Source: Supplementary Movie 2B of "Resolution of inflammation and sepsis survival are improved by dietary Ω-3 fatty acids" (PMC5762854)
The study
The authors give mice lipid emulsions with or without added omega-3 fatty acids (fish oil), or vehicle, and test what these do to the onset and resolution of acute inflammation, in peritonitis caused by zymosan A (ZyA) and in a sepsis model.

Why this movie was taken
It is one of a pair, omega-3 emulsion and vehicle, showing leukocytes in postcapillary venules of the cremaster muscle by intravital microscopy in living mice with ZyA peritonitis. This one should be the vehicle mouse; that rests on file order, as no treatment is printed in the frames. Circulating leukocytes are stained with injected rhodamine-6G (bright in the grey image). Added marks: red circles, leukocytes counted as rolling; yellow circles, leukocytes counted as adherent. A green outline is labelled 5034.69 µm² and a green line 60.62 µm; the paper does not explain these. Single panel, described as a 20 s time-lapse; no clock is printed, and it is unclear whether 20 s is real or playing time.

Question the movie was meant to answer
How do leukocytes behave along the venule wall in a vehicle-treated mouse, for comparison with an omega-3-treated one?

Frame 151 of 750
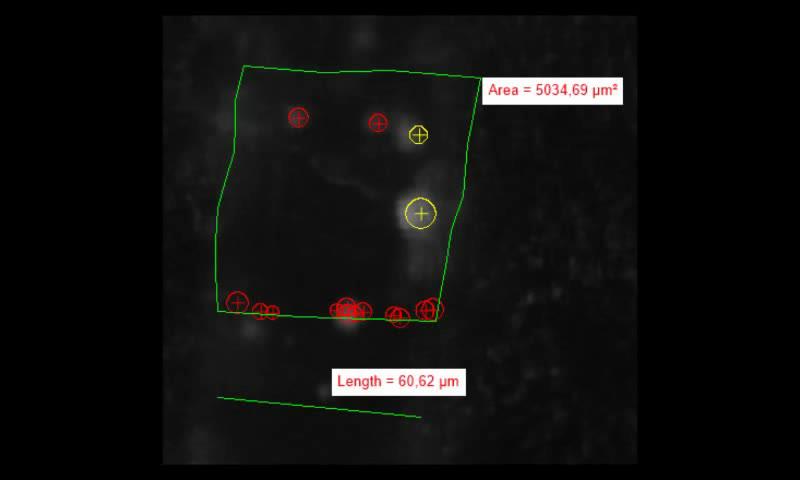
In the mouse cremaster, a postcapillary venule is holding a few leukocytes against its wall while others pass along it. These venules are where blood leukocytes usually leave the circulation. From other work, zymosan activates macrophages through TLR2 and dectin-1 (PMC1065330), and the mediators they release activate endothelium. Selectins then catch leukocytes through PSGL-1, and these weak bonds break and re-form under flow, so the cells roll. Chemokines switch on β2 integrins, which bind ICAM-1 and arrest them. The omega-3 comparison asks whether the emulsion shifts this balance; the title card that opens the clip names this the vehicle mouse.

Rhodamine-6G, retained mainly in mitochondria, lights up leukocytes but not red cells, leaving the lumen dark. The 60.62 µm line probably gives the venule's diameter and the outline the wall area scored. Two bright leukocytes near one side wall are scored as adherent; both sit slightly to the same side of their marks, which suggests tissue movement rather than crawling. About a dozen rolling marks crowd one end of the segment, most without a bright cell beneath, so they probably show where scored cells cross the boundary rather than cells present now. Recruitment is therefore under way, with few cells arrested, but one frame cannot show speed or flow direction.

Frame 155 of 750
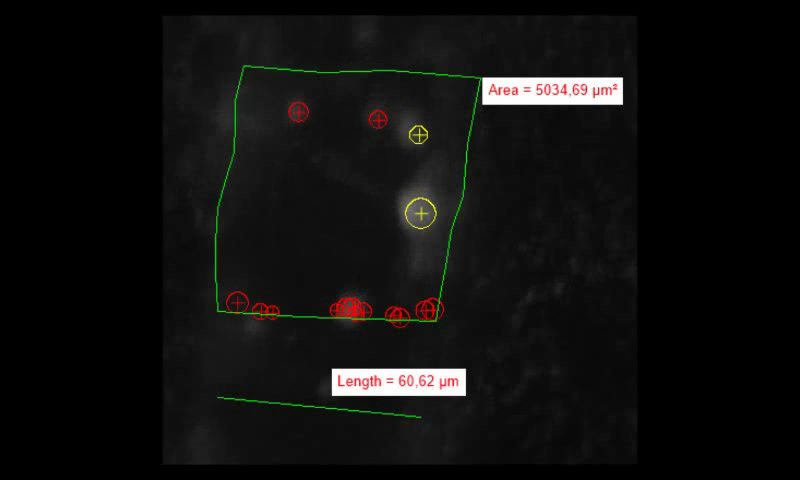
At least one leukocyte is probably rolling into the scored segment, while the two adherent cells keep their hold on the wall. The bright cell at the crowded end advances about 2-3 µm across the boundary, judged against the 60.62 µm line, and one rolling mark moves with it. The larger adherent cell and surrounding tissue also shift by about 1 µm and change focus, so I would credit only the excess, perhaps 1-2 µm, to rolling. If the movie's 20 s is real time, that is roughly 10-15 µm/s, plausible for selectin-mediated rolling and far slower than blood in the free stream. The adherent cells show no clear displacement of their own, as expected for integrin-held cells, though so short an interval cannot prove arrest.

Two rolling marks farther along also advance, by only 1-1.5 µm, close to the shared shift. Marks therefore follow individual cells, and the crowded end is probably upstream.

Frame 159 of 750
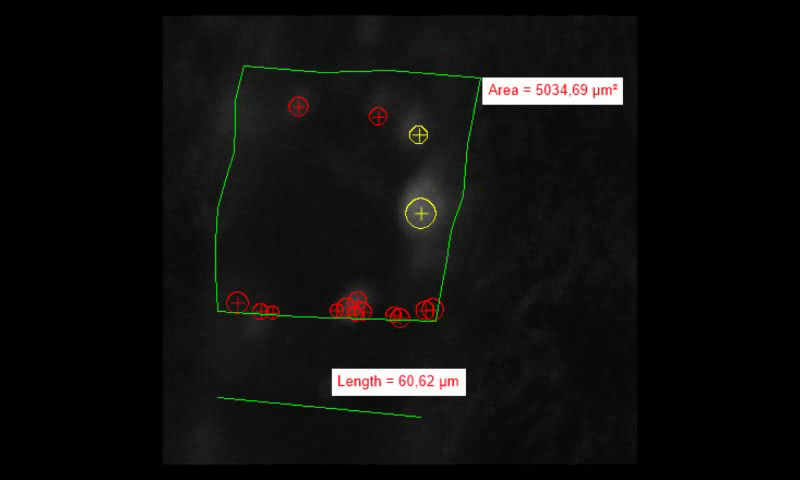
Leukocytes stay close to the venule wall while the tissue itself moves, and the adherent pair is not swept along by the flow. The bright cell near the entry end drifts about 1 µm farther in and almost 2 µm sideways. The larger adherent cell drifts the same way, by about 1.5 µm sideways and nearly 2 µm along the vessel, as its glow spreads. Over this short interval the entry cell thus shows no clear movement relative to the wall, and the drift of an arrested cell in the same direction argues for tissue motion and against crawling.

The two rolling marks farther along advance by about 1.5 and 1 µm. That is no more than the shared shift, so rolling is likely here but cannot be separated from sway, and the cells beneath are barely visible. No speed should be read from this step alone. No new arrest or detachment is visible.

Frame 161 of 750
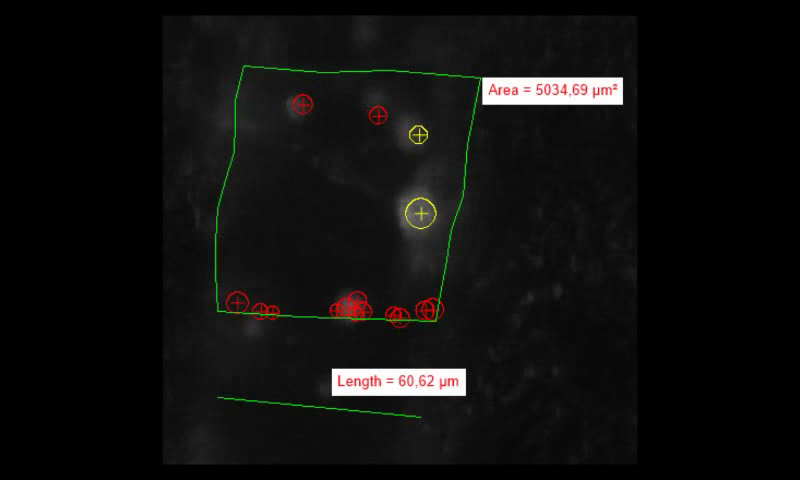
The two adherent leukocytes swing back with the venule wall, as expected for cells held by integrin bonds to a moving tissue. The larger one returns by about 3 µm along the vessel and 2 µm sideways, ending almost exactly where it was at frame 151. The whole field sharpens too, so a pulse or breath has probably carried the cremaster through one cycle and back through the focal plane.

That common position allows a fairer test of rolling. The bright entry cell also swings back, about 2.5 µm sideways and a little toward the boundary, yet it remains roughly 2.5 µm farther into the segment than at frame 151. The two leading marks are about 3.5 and 2 µm farther along, although over this last step they move mainly with the tissue. Net rolling over the cycle is therefore about 5-11 µm/s if 20 s is real time. No arrest or detachment is visible.

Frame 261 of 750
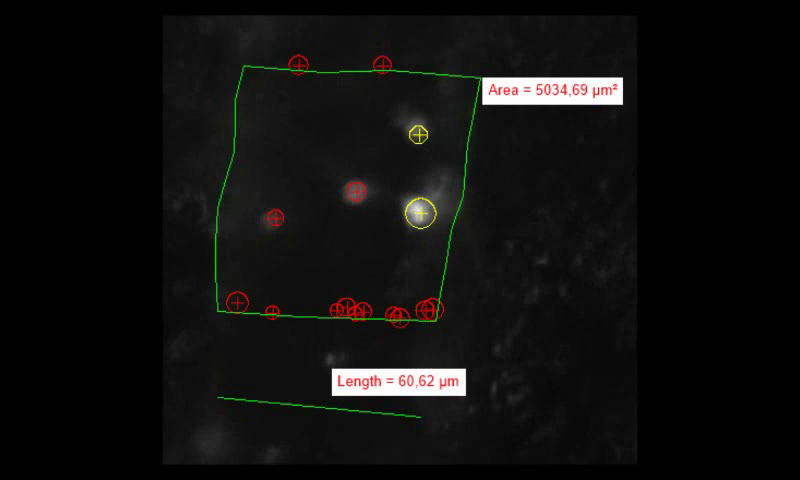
Two leukocytes roll deep into the segment while the arrested pair holds, so the venule is catching and passing cells without adding to the scored adherent pool. The entry cell has advanced about 32 µm, far beyond the tissue sway. If 20 s is real time, it averages about 10 µm/s, a plausible speed for selectin bonds forming at the cell's front and breaking behind. It does not hold that pace: it quickens to about 13 µm/s and then halves. A fainter cell, probably the one just outside the boundary earlier, enters and covers about 30 µm. It is quicker than its neighbour toward the end, perhaps from bond rupture, though tissue pulsation adds to single steps.

The two leading rollers have passed through the exit, where their marks now rest with no clear cell beneath. The adherent cells stay at the same wall sites, consistent with β2-integrin arrest resisting the flow that carries the rollers past. No roller has been seen to convert to firm adhesion.

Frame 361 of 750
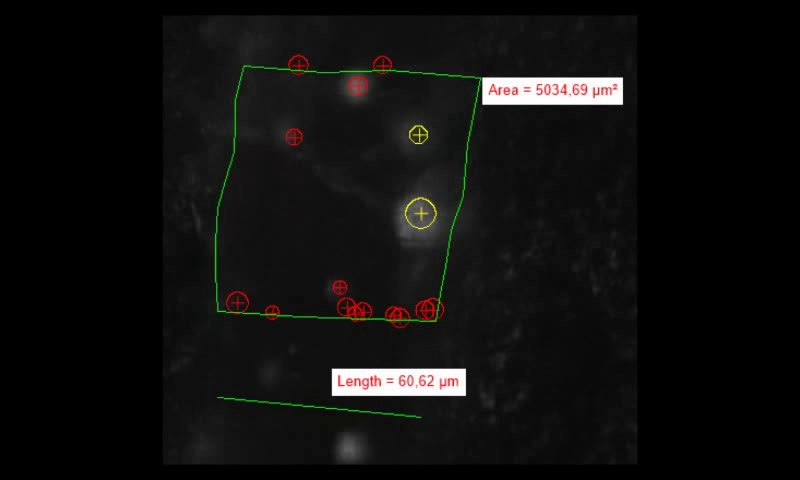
The venule keeps delivering leukocytes along its wall while the adherent pair stays put, and the rollers move in stops and starts. The brighter roller again covers about 32 µm (about 10 µm/s on average if 20 s is real time), but it creeps at roughly 7 µm/s, bursts forward at about 17-20 µm/s around frames 323-345, and then slows again. From other work, a rolling neutrophil jumps forward when one of its membrane tethers breaks (PMC4928115), so uneven bond loss could give such bursts, as could local shear. The fainter roller covers about 25 µm, nearly all of its quick travel before frame 300, after which it falls to about 5 µm/s.

A third leukocyte lingers just upstream until about frame 300, then speeds up and enters. Its mark was waiting in the entry cluster, supporting the view that those marks are entry positions. Another bright cell now approaches upstream.

The adherent cells look dimmer and more diffuse but sway around the same sites, so defocus is likelier than detachment. Some cremaster protocols require 30 s without movement (PMC2246221), longer than this movie.

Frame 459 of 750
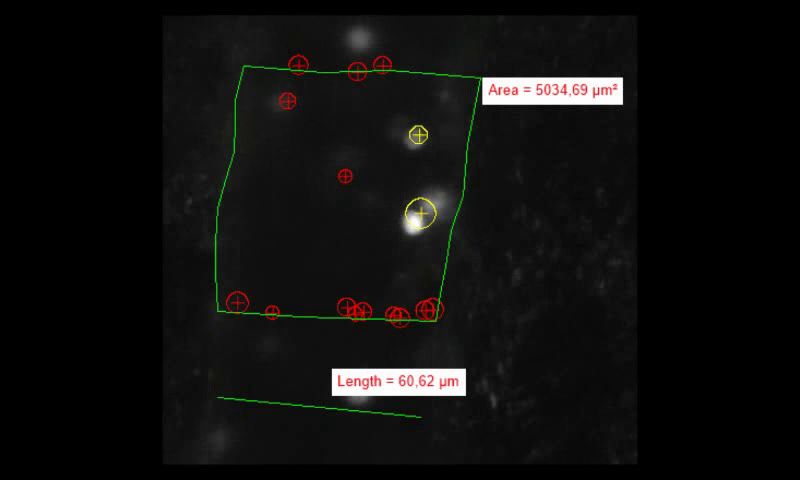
Leukocytes still roll along the venule at unequal speeds while the adherent pair holds. The brighter roller leaves the scored segment and lies just beyond its exit, after only about 14 µm of travel. The fainter roller creeps about 10 µm, near 3 µm/s if 20 s is real time, while the third leukocyte covers about 33 µm (10 µm/s), although it is barely visible. A general drop in flow is therefore unlikely. Differences in selectin bonds, local shear or early chemokine-driven integrin engagement could explain the spread. Slowing alone is not arrest, and no roller stops for good.

Just outside the entry, a faint unscored leukocyte nearly stalls from about frame 400, close to where the third cell had lingered. Two cells slowing in turn at one level of the vessel hint that the wall or flow there favours slow rolling.

The adherent pair brightens abruptly near frame 403 at the same sites, which fits refocusing rather than detachment. A softer body beside the larger one, toward the side wall, stays with it and may be an uncounted leukocyte or an out-of-focus part of the same cell. The bright upstream cell advances roughly 15 µm toward the segment, so supply continues.

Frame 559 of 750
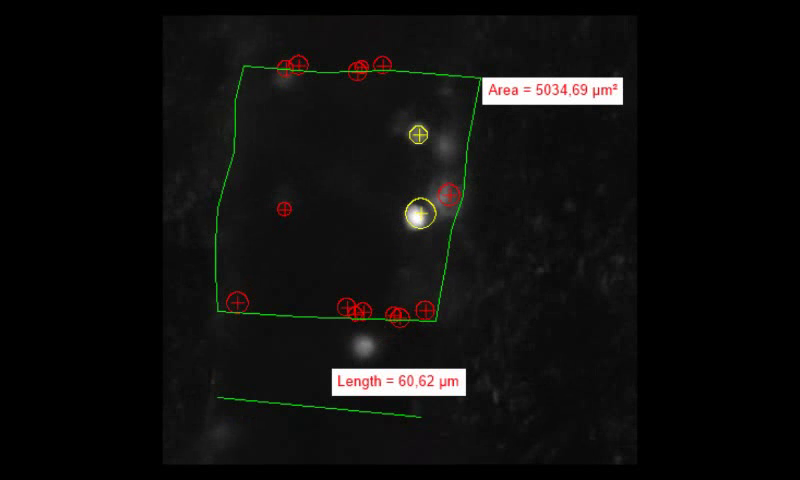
The venule wall is now handling leukocytes in two ways: most roll through at varied speeds, while a separate stream follows the side wall past the arrested pair. The slow faint roller covers only about 8 µm to the exit, while the third cell covers about 30 µm and speeds up before leaving. A new roller, the one that had stalled outside, enters and makes about 31 µm at roughly 13-15 µm/s if 20 s is real time. The bright upstream cell gains about 15 µm but almost stops after frame 490, at the same level just outside the entry where two cells lingered before. That repetition favours something local, such as dense selectin or low shear, alongside cell-by-cell differences; bulk flow is not the cause, since its neighbours keep moving.

Along the side wall, an unscored soft body separates from beside the larger adherent cell after about frame 500 and creeps onward at about 6 µm/s. A scored leukocyte from the entry corner then arrives fast, brakes beside the held cell and barely moves from frame 551. This looks like a pause in rolling, but it is too brief to call arrest. The adherent pair keeps its sites.

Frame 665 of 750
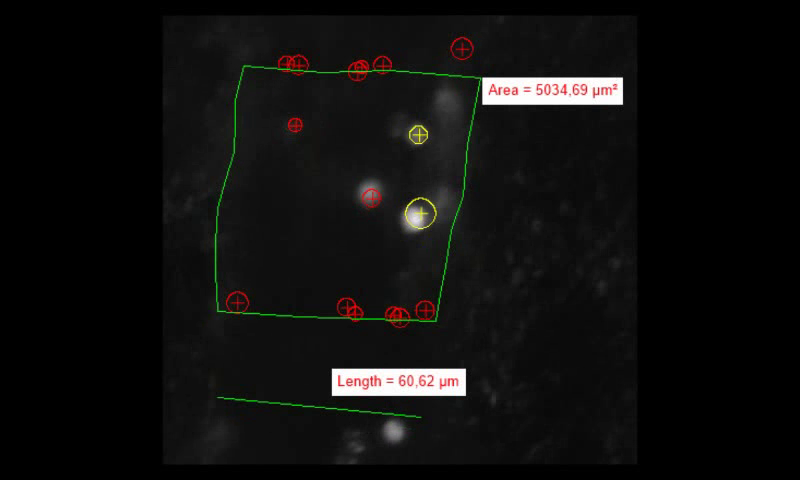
Rolling leukocytes change speed as they travel. The bright upstream cell crosses into the segment and covers about 46 µm; it moves at 6-7 µm/s until about frame 619, then at 18-20 µm/s if 20 s is real time. Its slowness outside was therefore not a prelude to arrest. The faint roller does the opposite, falling from about 13 to 3-5 µm/s near frame 590, roughly two-thirds of the way along, where the earlier faint roller in the same lane had slowed too. A vessel-wide change in flow is unlikely; patches of denser selectin or lower shear would explain cells slowing at shared places.

The paused side-wall leukocyte lets go near frame 569, jumps about 18 µm within a quarter of a second, overtakes the slow unscored body and leaves by about frame 615. Its stall of about half a second was thus not firm adhesion; sudden loss of its last bonds is a likely cause. The slow body creeps on another 14 µm or so, and a soft patch remains beside the larger adherent cell throughout.

The adherent pair sways but keeps its sites, no roller has joined it, and another bright leukocyte approaches upstream.

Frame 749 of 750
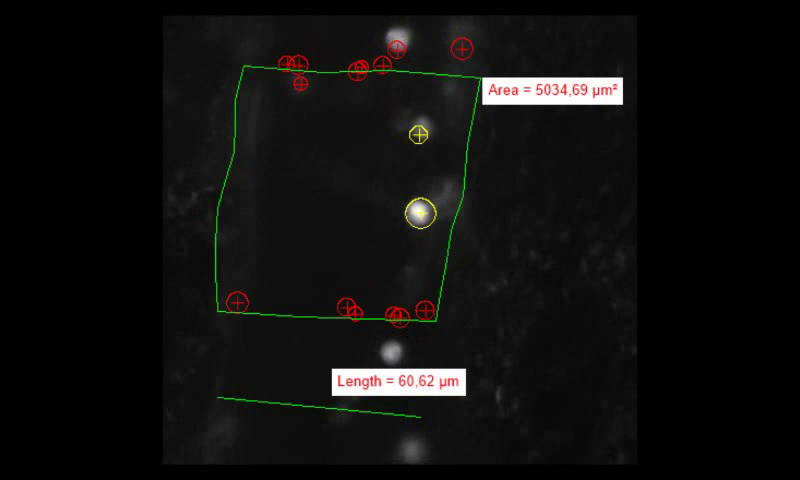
Selectin-dependent rolling probably continues to outpace arrest to the end: the venule passes one bright leukocyte out of the scored segment and brings another toward it, but captures none firmly. The bright roller covers about 46 µm past the arrested pair and leaves, at about 16-17 µm/s if 20 s is real time. The faint roller's mark gains only about 13 µm, near 5 µm/s, and stops short of the exit. Neither changes pace sharply in this interval, so two cells a few cell diameters apart keep a threefold difference in speed, which points to each cell's bonds or its local patch of wall and shear rather than bulk flow. The unscored soft body on the side wall also creeps out of the exit, so the scored count misses at least one slow roller. The next leukocyte gains about 24 µm, still outside the segment, with another behind it.

The adherent pair swings a few micrometres with the tissue and returns, as expected for integrin-held cells. Six entry marks remain unused, so they cannot all represent cells arriving in this clip; a longer recording was perhaps scored. Two adherent cells among many rollers is this mouse's pattern.

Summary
The inflamed cremaster venule slows blood leukocytes by letting them roll on its wall, and it holds only a few. From other work, selectin–PSGL-1 bonds support rolling, and chemokine-activated β2 integrins binding ICAM-1 cause arrest; this movie shows the behaviour but not the molecules.

From frame 151 to 749, two leukocytes stayed at their wall sites, swaying but never leaving. Their dim phase ends abruptly near frame 403, which fits refocusing and not detachment and recapture.

Rolling was stop-and-go. The first bright cell crossed at about 10 µm/s on average if 20 s is real time, with a burst near frames 323–345 between slow stretches. The next crept outside the entry until about 619, then moved at 16–20 µm/s and had left by 749. A side-wall leukocyte paused beside the larger held cell, then jumped ahead near frame 569. Seven rolling marks reached or passed the exit, an eighth stopped just short, and no roller visibly arrested. More leukocytes were arriving at the end.

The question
The movie answers it partly. In this vehicle mouse, named on the title card, leukocytes mostly roll through at uneven speeds (about 2–20 µm/s), while two stay held, about 400 per mm² if the outline is the wall area scored. The paired omega-3 movie has about a dozen rolling marks and no adherent mark in a similar area, and a few trackable rollers move at roughly 20–45 µm/s. Two bodies just downstream of its outline do stay put, so its wall is not wholly free of possible adherent cells. In other work, an emulsion containing fish oil reduced leukocyte adhesion in LPS-inflamed cremaster (PMC4341856).

Several limits remain. The footage lasts 20 s after the title, shorter than a 30 s adhesion criterion (PMC2246221). Several marks lack a visible cell, six never leave the entry, and at least one slow roller is unscored. Emigration was not seen. One venule per treatment, with flow unmeasured, cannot show a drug effect.

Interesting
Rollers slowed at shared places. Three lingered in turn just outside the entry (about frames 236–300, 400–460 and 490–559) and sped up afterwards. Two in one lane slowed about two-thirds of the way along (near 300 and 590). Patchy selectin or local low shear could do this; I am fairly sure of the pattern, less of the cause. Flow beads, with P- and E-selectin staining and blockade, would test it.

The side-wall leukocyte jumped about 18 µm within a quarter of a second (567–575). From other work, breaking tethers make rolling neutrophils jump, in small steps (PMC4928115); this longer jump may be brief full detachment. A soft patch beside the held cell never left and may be a third held leukocyte or part of the first. Confocal imaging with Ly6G and PECAM-1 labels would tell.

The held cell sways about every 9 frames, near 200 cycles per minute if 20 s is real time. That matches a mouse heart rate of about 200 per minute under ketamine–xylazine (PMC10911610). The picture refreshes only about 12 times a second for much of the clip, so a faster heartbeat could appear slowed. Recording ECG and respiration alongside would identify it and calibrate every speed here.

